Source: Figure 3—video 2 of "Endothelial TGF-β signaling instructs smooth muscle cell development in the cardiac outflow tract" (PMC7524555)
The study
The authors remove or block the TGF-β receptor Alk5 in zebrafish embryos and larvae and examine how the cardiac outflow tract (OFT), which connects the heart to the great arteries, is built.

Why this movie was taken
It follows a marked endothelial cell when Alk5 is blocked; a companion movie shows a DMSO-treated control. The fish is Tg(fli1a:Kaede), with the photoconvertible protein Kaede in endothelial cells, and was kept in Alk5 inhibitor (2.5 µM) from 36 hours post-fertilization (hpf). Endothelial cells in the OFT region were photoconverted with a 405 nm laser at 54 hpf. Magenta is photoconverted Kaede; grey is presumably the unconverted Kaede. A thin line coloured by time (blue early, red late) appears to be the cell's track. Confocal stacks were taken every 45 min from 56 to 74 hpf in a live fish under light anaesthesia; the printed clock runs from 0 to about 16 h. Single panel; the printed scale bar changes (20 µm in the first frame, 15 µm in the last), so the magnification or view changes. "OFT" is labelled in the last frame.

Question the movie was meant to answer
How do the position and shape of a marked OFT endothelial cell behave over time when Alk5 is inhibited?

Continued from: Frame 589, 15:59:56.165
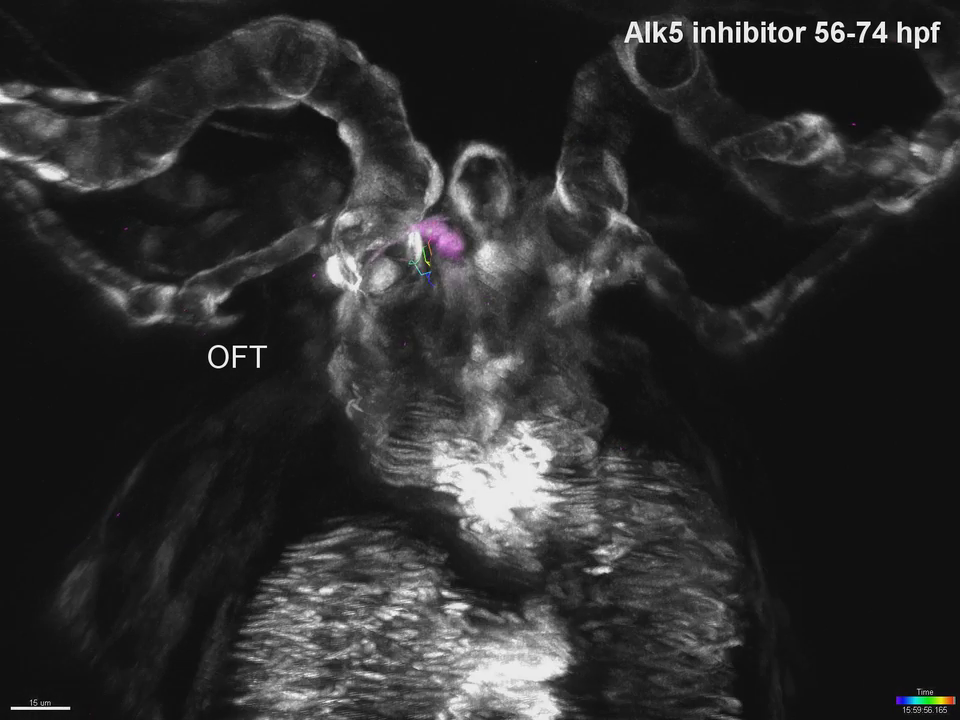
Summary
The outflow tract carries each ventricular beat into the arch arteries, and its endothelial lining normally receives TGF-β signals through Alk5. Here that kinase was inhibited from 36 hpf, while photoconverted Kaede marked one endothelial cell at the tract's distal end. At clock 0 the cell is compact, about 10 µm across, without visible protrusions. By 2 h 46 min it has shifted only about 4 µm distally and looks slightly broader. By about 5.5 h it is roughly 8 µm from its start and wedge-shaped. By about 7 h a thin process reaches sideways toward the tract's side wall, and it is still there at the end. The track doubles back until about 12 h, then the cell advances another 7–8 µm. At 16 h it lies 12–14 µm from its start, depending on viewing angle, beside an arch artery base, with a two-lobed body. The heart is beating in both the first and final scans. Much of the displacement may be tissue movement or tilt, because the proximal wall shifts distally too.

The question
Partly answered. With Alk5 inhibited, the marked cell shifts modestly and erratically away from the ventricle and changes from a compact patch into an irregular body with a sideways process. The clock-0 and 16 h frames show this best. Active migration is not proven: the cell's projected distance from the bright proximal wall is nearly the same at start and end (about 59 and 62 µm), although tilt and tissue change make that landmark imperfect, and the surrounding endothelium is hidden in between. In the companion DMSO movie the marked cell first slips back a little, then moves about 33 µm distally overall, while the ventricular border does not advance with it. It ends about 18 µm long and 7 µm wide, aligned with the tract. Reduced distal travel and poor alignment under inhibition are therefore suggested. One cell per condition, with different starting positions, cannot establish it.

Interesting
1. The cell lingers and backtracks, then advances at about 2–3 µm per hour. It might have gained polarity or lost an attachment, or simply been carried. Confidence is moderate for the path, low for the cause. Tracking several cells against fixed endothelial landmarks, with junction and Golgi reporters, would separate crawling from tissue transport.

2. The thin process forms hours before the late advance and points across the path, so it looks more like an attachment or a misdirected extension than a trailing tail. The second lobe appears only in the last scan, as a cleft in one wedge. It could be a fold in one cell or two apposed cells after division. I am fairly sure of the shape, unsure of cell number. Nuclear and membrane reporters imaged every few minutes would decide.

3. Near the arch bases, the final endothelium shows bright folds, a rounded patch and a ring-like vessel profile not evident at the start. These could reflect junction remodelling or cell accumulation, but depth and viewing angle may explain them, and arch endothelium also looks brighter and sharper by 16 h in the DMSO fish. Confidence is low. Matched optical sections with nuclear counts, in inhibitor and DMSO fish, would test this.

